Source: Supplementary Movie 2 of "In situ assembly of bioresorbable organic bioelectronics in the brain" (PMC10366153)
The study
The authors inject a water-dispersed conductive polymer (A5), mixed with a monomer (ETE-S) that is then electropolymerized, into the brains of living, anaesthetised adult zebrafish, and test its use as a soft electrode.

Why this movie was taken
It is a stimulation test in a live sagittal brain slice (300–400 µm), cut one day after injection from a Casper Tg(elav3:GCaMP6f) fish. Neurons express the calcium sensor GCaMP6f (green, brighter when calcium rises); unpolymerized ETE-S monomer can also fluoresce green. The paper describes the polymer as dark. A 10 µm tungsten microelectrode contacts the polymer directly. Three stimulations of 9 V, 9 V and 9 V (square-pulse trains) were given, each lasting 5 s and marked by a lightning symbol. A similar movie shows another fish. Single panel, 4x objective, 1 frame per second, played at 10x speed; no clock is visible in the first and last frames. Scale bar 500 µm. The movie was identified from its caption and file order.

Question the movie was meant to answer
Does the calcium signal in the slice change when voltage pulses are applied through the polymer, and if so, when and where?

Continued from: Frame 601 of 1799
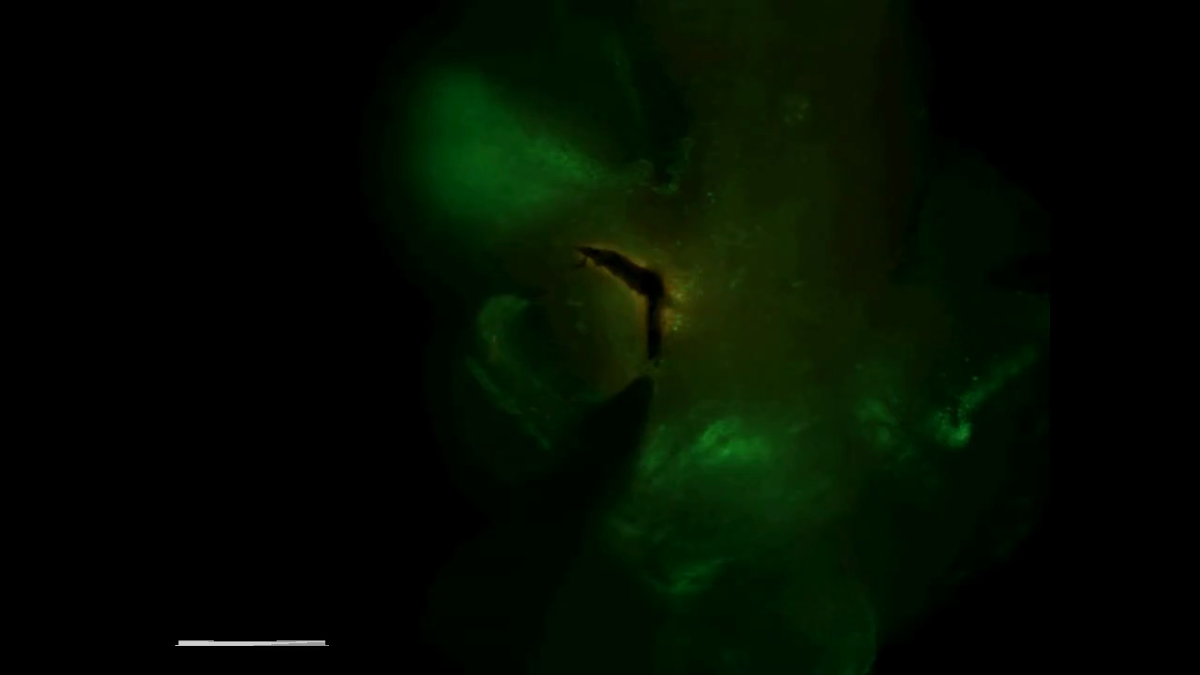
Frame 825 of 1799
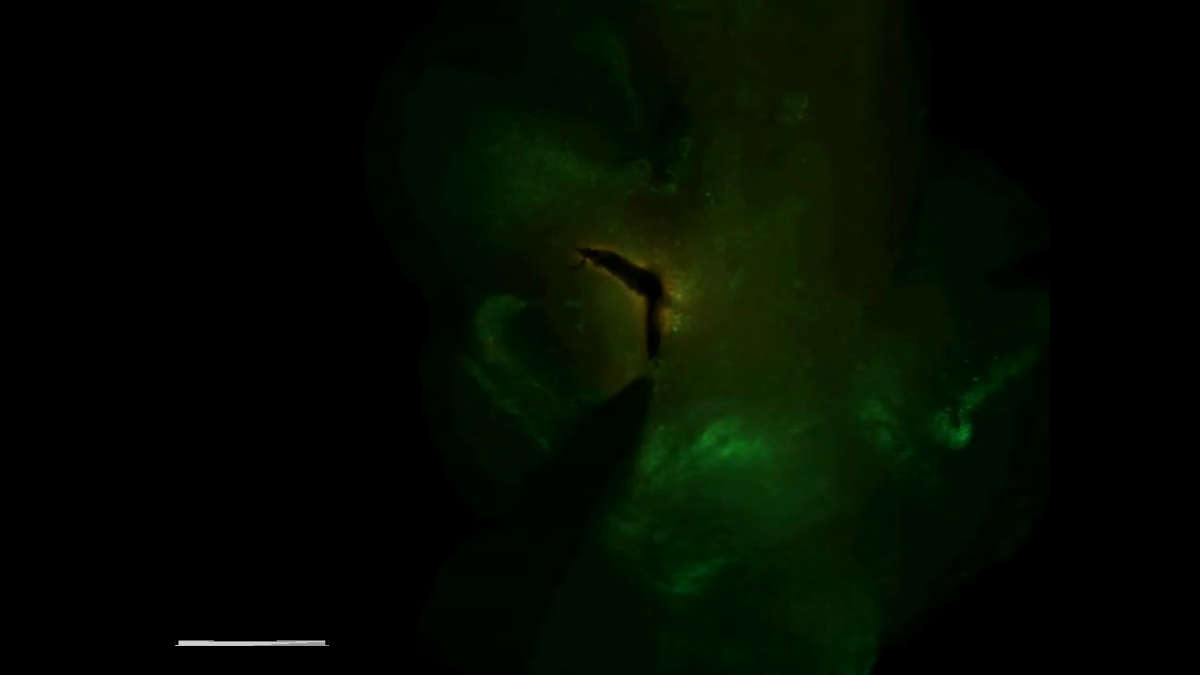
The neighbouring lobe's neurons have finished most of their recovery, and the slice has settled into a quiet state close to its pre-stimulus one. GCaMP6f falls steeply up to about frame 676, then changes little. The outer lobe goes nearly dark, while its inner part and neck keep a faint, speckled signal, probably resting fluorescence or a small remaining calcium load. The lost glow was smooth, so much of it probably came from cells below the focal plane.

This decline suggests that pumps and exchangers have cleared the load and that the cells have repolarized, arguing against lasting calcium overload from the pulses. No rebound or spontaneous re-ignition appears in the moments sampled, so the circuit does not visibly sustain excitation unaided. The electrode-side band has plateaued, suggesting that its recovery finished first.

A single smooth recovery does not separate afterdischarge from spreading depolarization. The next train may help, since a recent depolarizing wave would probably leave the lobe less responsive, although brief refractoriness may already have passed.

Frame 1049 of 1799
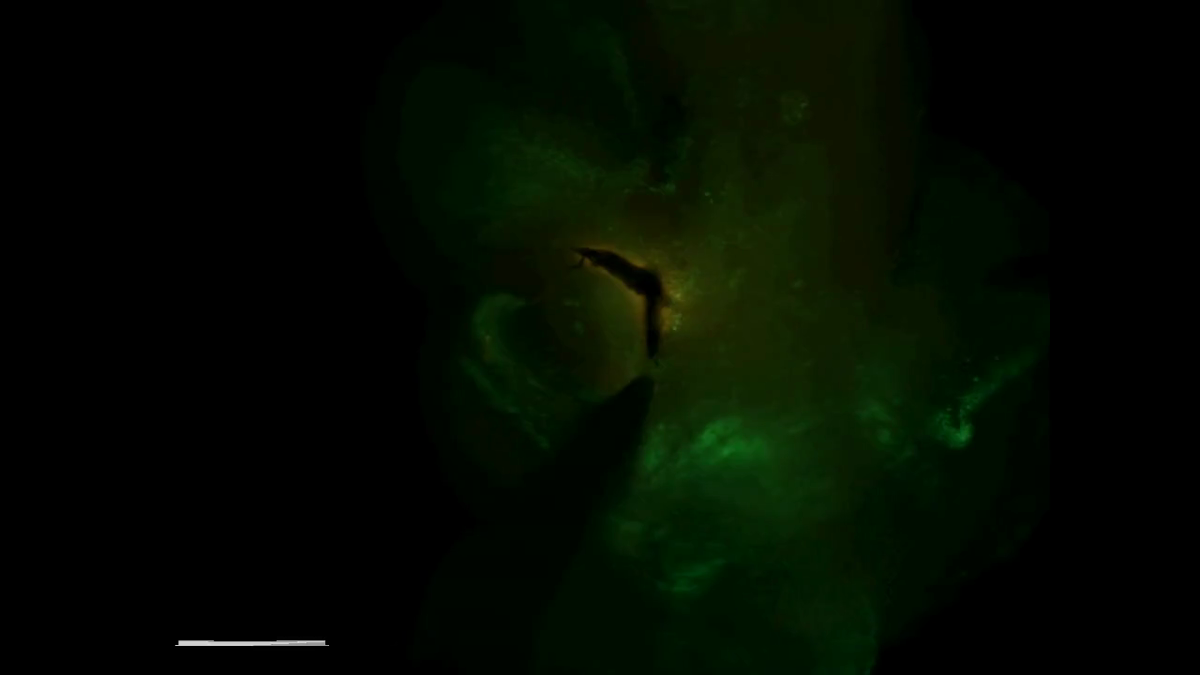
The slice's neurons remain at rest, with no lightning symbol and no new calcium rise in the moments sampled. A short train could fall between these moments, but a response like the first would have lasted long enough to be seen, so none of that size occurred.

The faint speckle left in the neighbouring lobe's inner part and neck barely changes, favouring resting fluorescence over a calcium load still being cleared. The electrode-side band also holds steady. Any slight dimming is too small and widespread to read as neurons quieting.

The lack of spontaneous re-ignition suggests that the first episode did not leave the circuit in a visibly self-firing state. During this pause, ion gradients and transmitter stores are probably recovering, though GCaMP6f cannot show that directly. A normal response to the next train would support such recovery, while a weaker one could reflect lasting refractoriness or less effective current delivery.

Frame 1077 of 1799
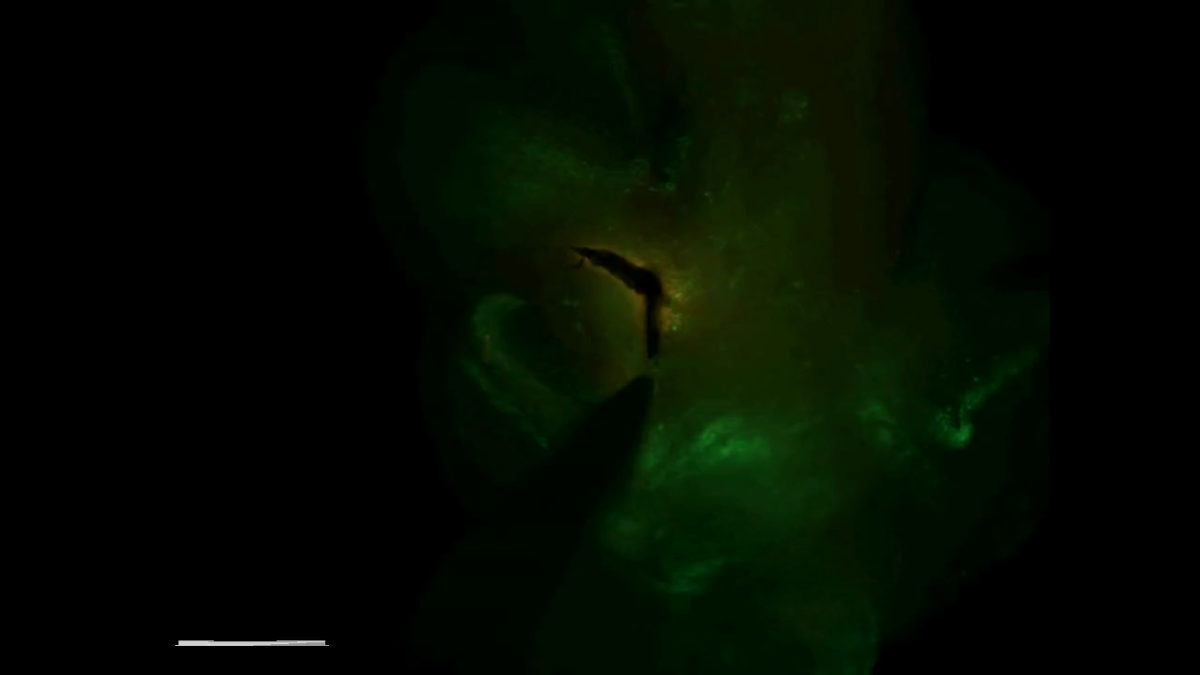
The slice's neurons stay at rest, and no second stimulation has begun. The first train's symbol lasted more than 20 frames, so one of similar length could not have slipped between these closely spaced samples, and this is a true pause. GCaMP6f holds steady in the electrode-side band, in the neighbouring lobe's faint inner speckle and in the brighter patches below the polymer. The small differences in sharpness between frames are no larger than compression flicker.

The closer sampling also shows no brief, synchronized flashes, so the recently excited populations are probably not producing visible afterdischarges, though sparse spikes in single cells would be lost at this magnification. The polymer and electrode tip keep their positions, so no visible loss of contact would explain a changed response to the next train. This gives a stable second baseline, but it cannot show whether excitability has fully recovered.

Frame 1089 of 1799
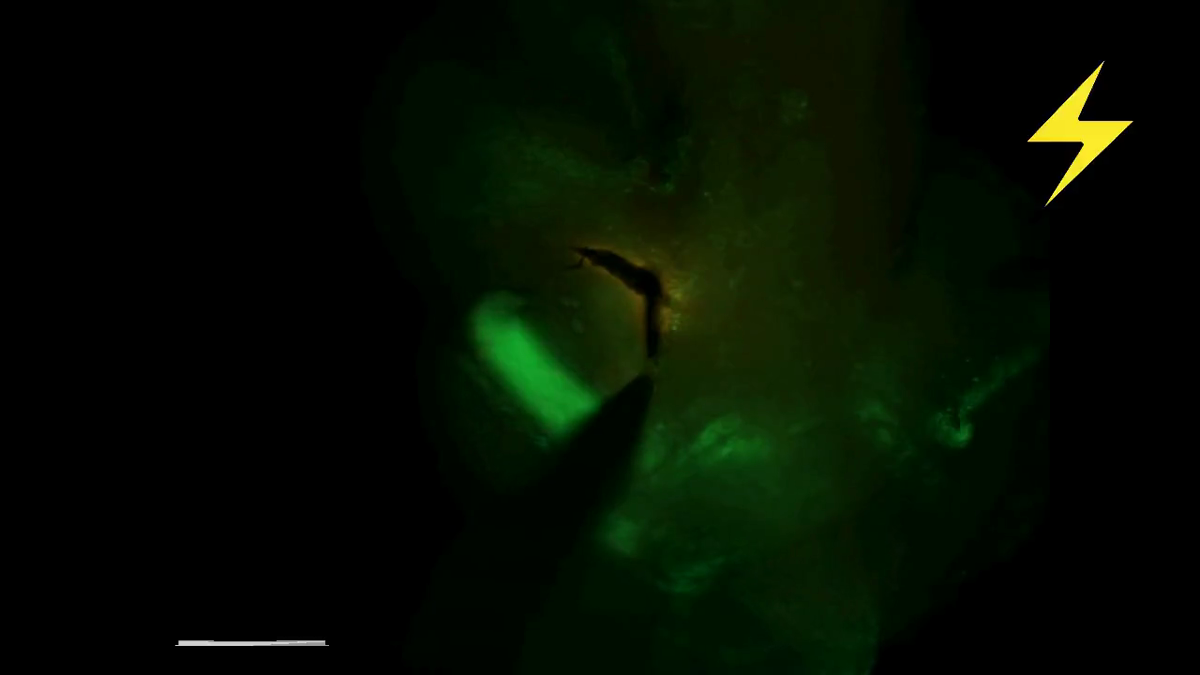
The second pulse train re-excites the neurons of the electrode-side band, so these cells have recovered enough to fire again and take up calcium. GCaMP6f rises first in the part nearest the electrode, then strengthens and fills the band toward its far, curled end over about eight frames. That is slower than the first train, which lit the whole band within about three. The order suggests that cells or axons near the electrode reach threshold first, and that repeated spikes and local recruitment carry the rest.

The small patch across the electrode strengthens only slightly, and the neighbouring lobe stays at its resting speckle, although its two patches had already appeared by this stage of the first train. The lobe's cells, or the synapses feeding them, may still be refractory, as after spreading depolarization, or depleted of transmitter. Weaker current delivery could also explain both the slower band and the silent lobe. The train is still running, so the lobe may simply respond late. Tissue bordering the polymer again barely changes.

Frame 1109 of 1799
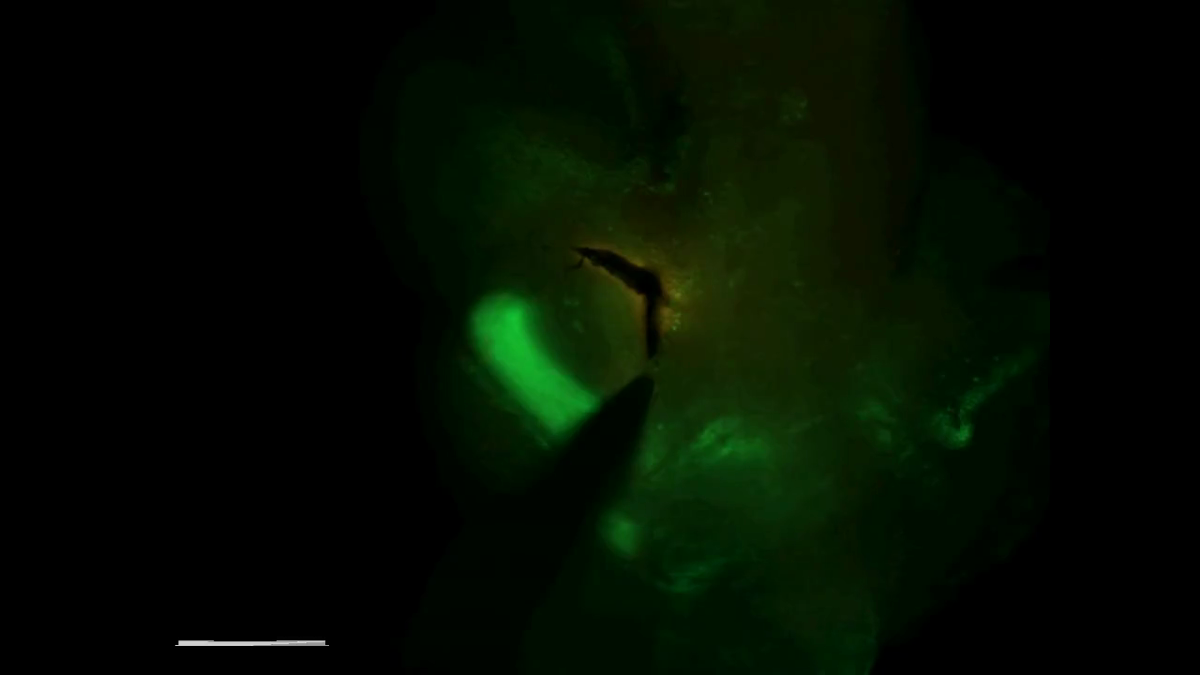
The second train has now fully driven the electrode-side band but has not recruited the neighbouring lobe. GCaMP6f fills the band through to its curled far end and levels off before the lightning symbol disappears, so calcium entry has probably come to match clearance, unless the signal is saturating. The small patch across the electrode also climbs a little, so excitation reaches cells on both sides of it.

The lobe stays at its resting speckle for the whole train, although the first train had lit it strongly by this stage. A late start during the pulses is therefore ruled out. Because the band still responds strongly, a general failure of current delivery is less likely, though a modest loss could leave the lobe below threshold. Lasting refractoriness in the lobe or depressed synapses onto it fits better, and would be expected after spreading depolarization, but a strong afterdischarge could also leave it. The band has not visibly begun to recover, and a delayed lobe response remains possible.

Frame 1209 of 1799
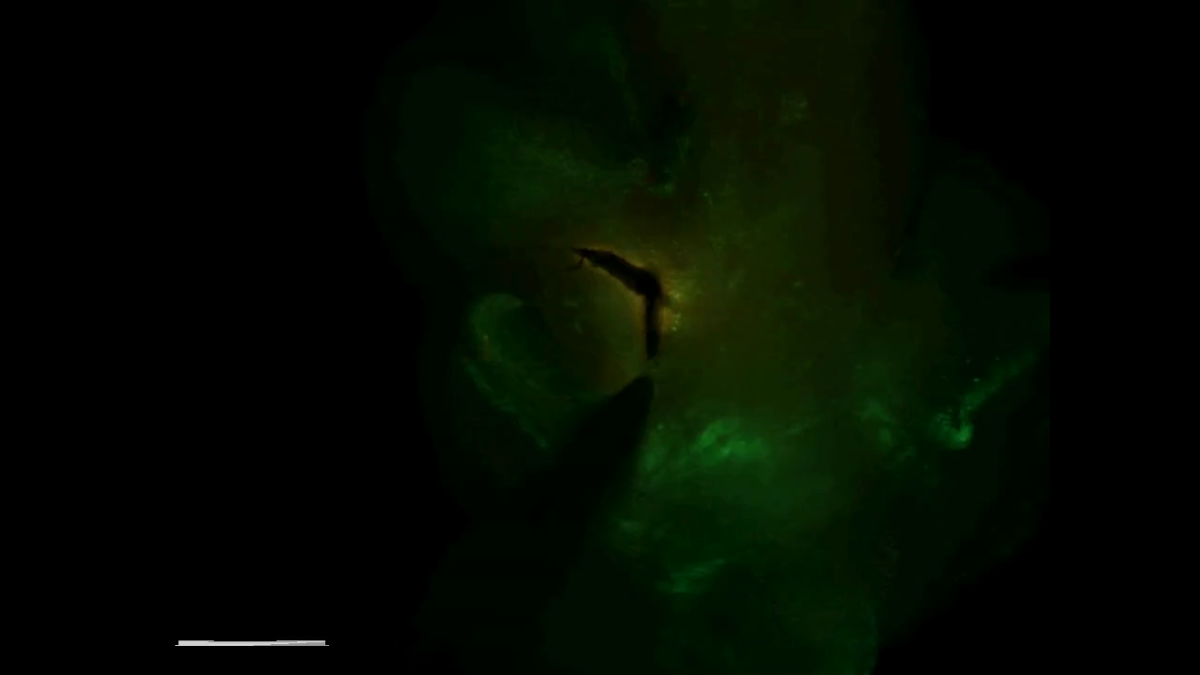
The electrode-side band recovers from the second train without passing its excitation on. Its calcium stays high after the lightning symbol disappears, then falls most steeply between about frames 1142 and 1176, and it is close to its resting outline by 1209. The part near the electrode and the curled far end fade together, although the near part had been recruited first, so recovery does not retrace recruitment within the band. The small patch across the electrode also sinks into its surroundings.

The band takes about 9-10 s after the pulses to lose half its signal and some 14-16 s to lose nine tenths, far longer than GCaMP6f's own decay. Prolonged firing or slow repolarization and extrusion probably sustains the signal, though sensor saturation could hide an early fall. The similar pace after the first train suggests that the band does not need the lobe's activity to stay excited.

The lobe shows no delayed response, so its failure outlasts the train. Refractoriness, depressed synapses or subthreshold drive remain possible. The band's second clearance again argues against lasting calcium overload there.

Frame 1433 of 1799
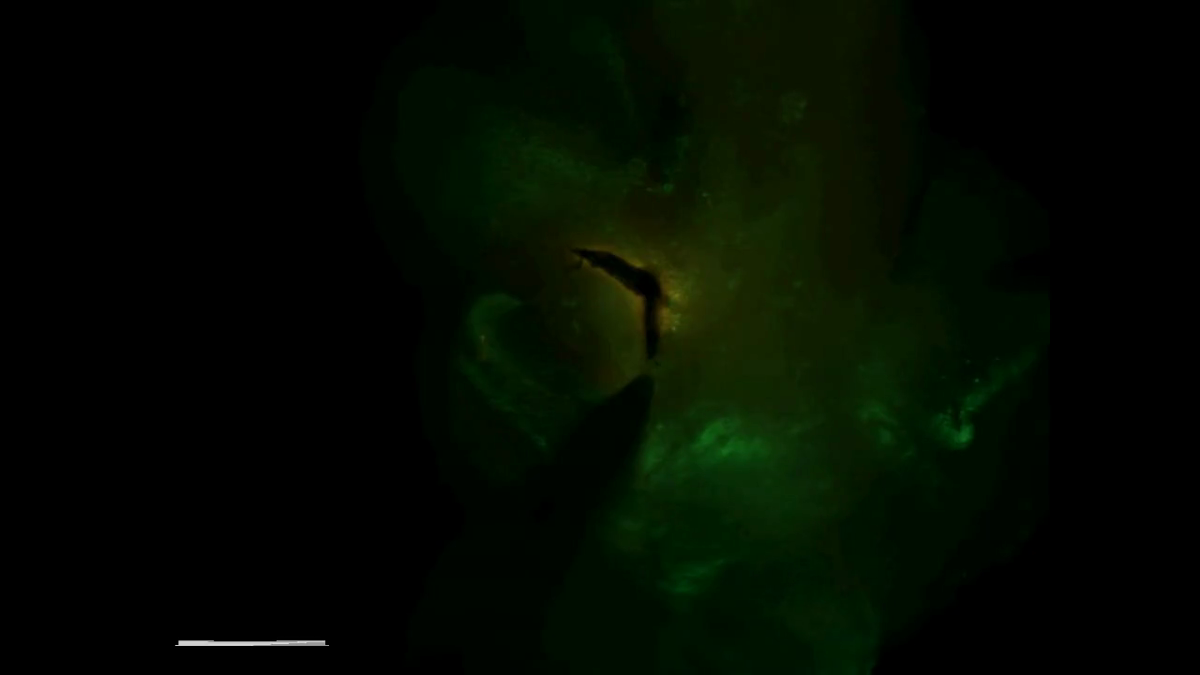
A small group of neurons beside the electrode shaft, at one edge of the patch across from the band, takes up calcium again without a visible new stimulus, then recovers. Its GCaMP6f signal jumps within about a second near frame 1228 to a compact spot roughly 50 µm across, then declines, at first slowly, and is nearly back to its earlier level by about 1330. The rest of the patch, which had answered the second train, does not join the jump; only a very faint haze appears beside the spot as it fades. No lightning symbol appears in this gap, and the electrode-side band stays at rest.

The abrupt onset is spike-like, but the decay lasts about 17-20 s, too long for a single spike's calcium transient. A delayed local afterdischarge, a small depolarization that failed to spread, or spontaneous firing could explain it. Irritation by the electrode is also possible, although the tissue makes no visible jump at the onset. The decline argues against lasting calcium overload.

The excitation recruits neither the band nor the neighbouring lobe, so it stays local. The later quiet gives a stable third baseline, although the lobe's responsiveness remains untested.

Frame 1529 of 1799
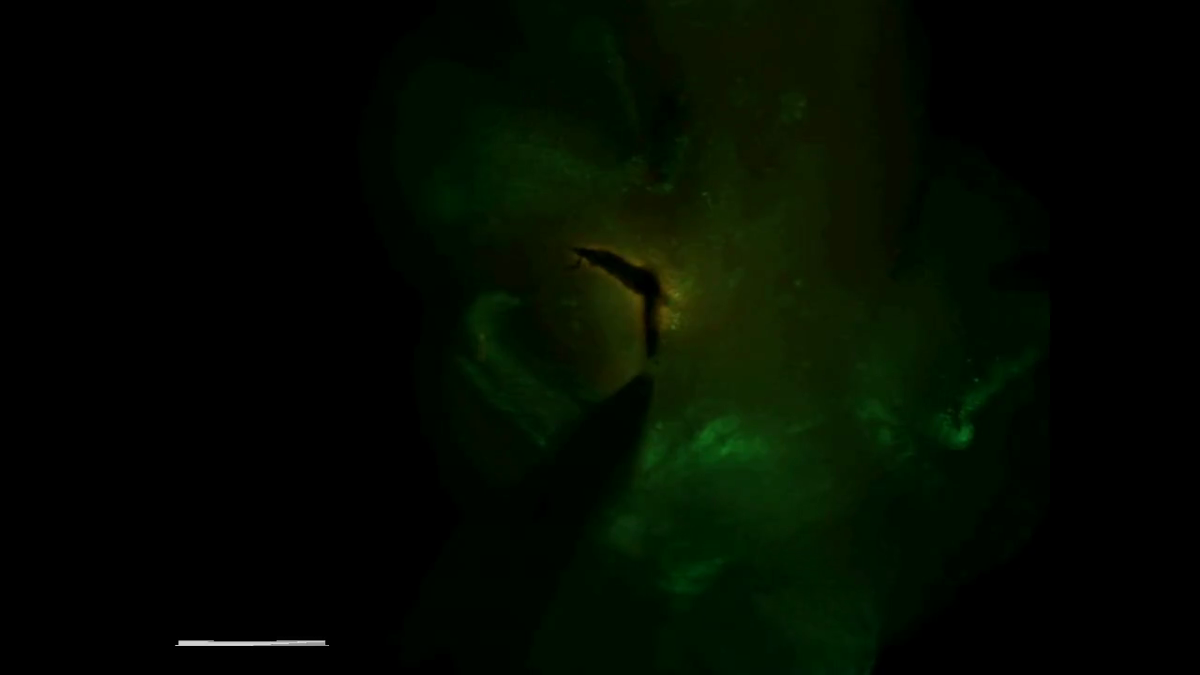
The slice's neurons rest through most of this interval, and then the populations that answered earlier trains begin to take up calcium together. GCaMP6f stays level until about frame 1525. By 1529 it has risen slightly in the electrode-side band, mainly in the part nearest the electrode, and in the small patch across the shaft. The neighbouring lobe's outer part also glows faintly more. The rise is small, but its placement in previously responsive groups makes it more convincing than flicker.

No lightning symbol is visible yet. The first two trains also began to brighten the band and patch within about half a second before their symbols appeared, probably because the file blends neighbouring acquisitions, so this is most likely the onset of the third train; spontaneous synchronized firing is less likely. Near-simultaneous onset on both sides of the shaft fits a shared electrical drive better than a wave creeping between them. If the lobe's rise continues, its failure during the second train was probably temporary, as refractoriness or depleted synapses would predict. Tissue bordering the polymer and the patches below it stay unchanged.

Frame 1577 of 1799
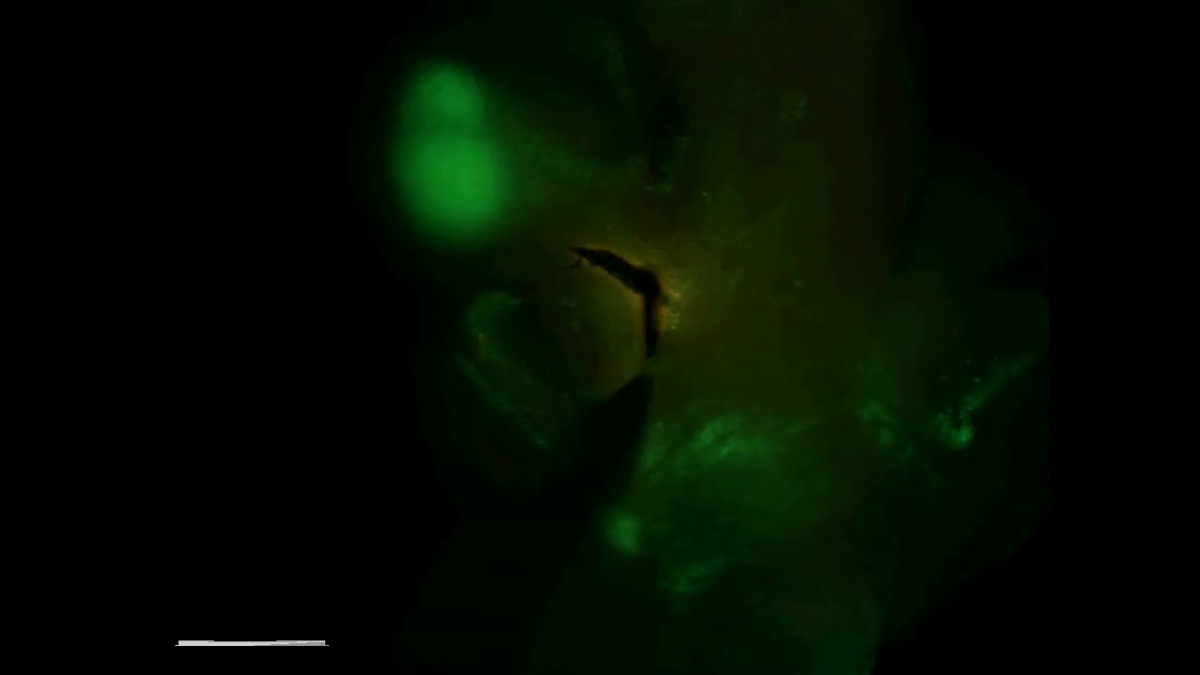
The third pulse train re-excites the neighbouring lobe, so its failure during the second train was temporary, as refractoriness or depleted synapses would predict. The lobe's larger cell group takes up calcium with the pulses, slows at a partial level, then surges again around the time the symbol disappears. The smaller group joins only afterwards and is bright by frame 1577. The first train lit both groups together, so this staggered order suggests that excitation spreads within the lobe, by recurrent synapses or a slow depolarizing wave.

The electrode-side band behaves differently: it responds weakly, with about a quarter of its earlier rise beside the electrode and almost none at the curled far end. Its GCaMP6f drops near rest by frame 1545, while the symbol is still on. Incomplete recovery, inhibition or depolarization block could limit its firing; the pause since the second train was shorter (about 75-90 s) than the one before it (about 105-125 s). This fast fall shows that its cells can clear a modest calcium load within seconds, so ongoing activity or depolarization probably helped sustain the earlier slow decays. The lobe's climb therefore needs no sustained band response. The patch across the shaft strengthens and stays lit.

The faint rise at frame 1529 was the train's onset.

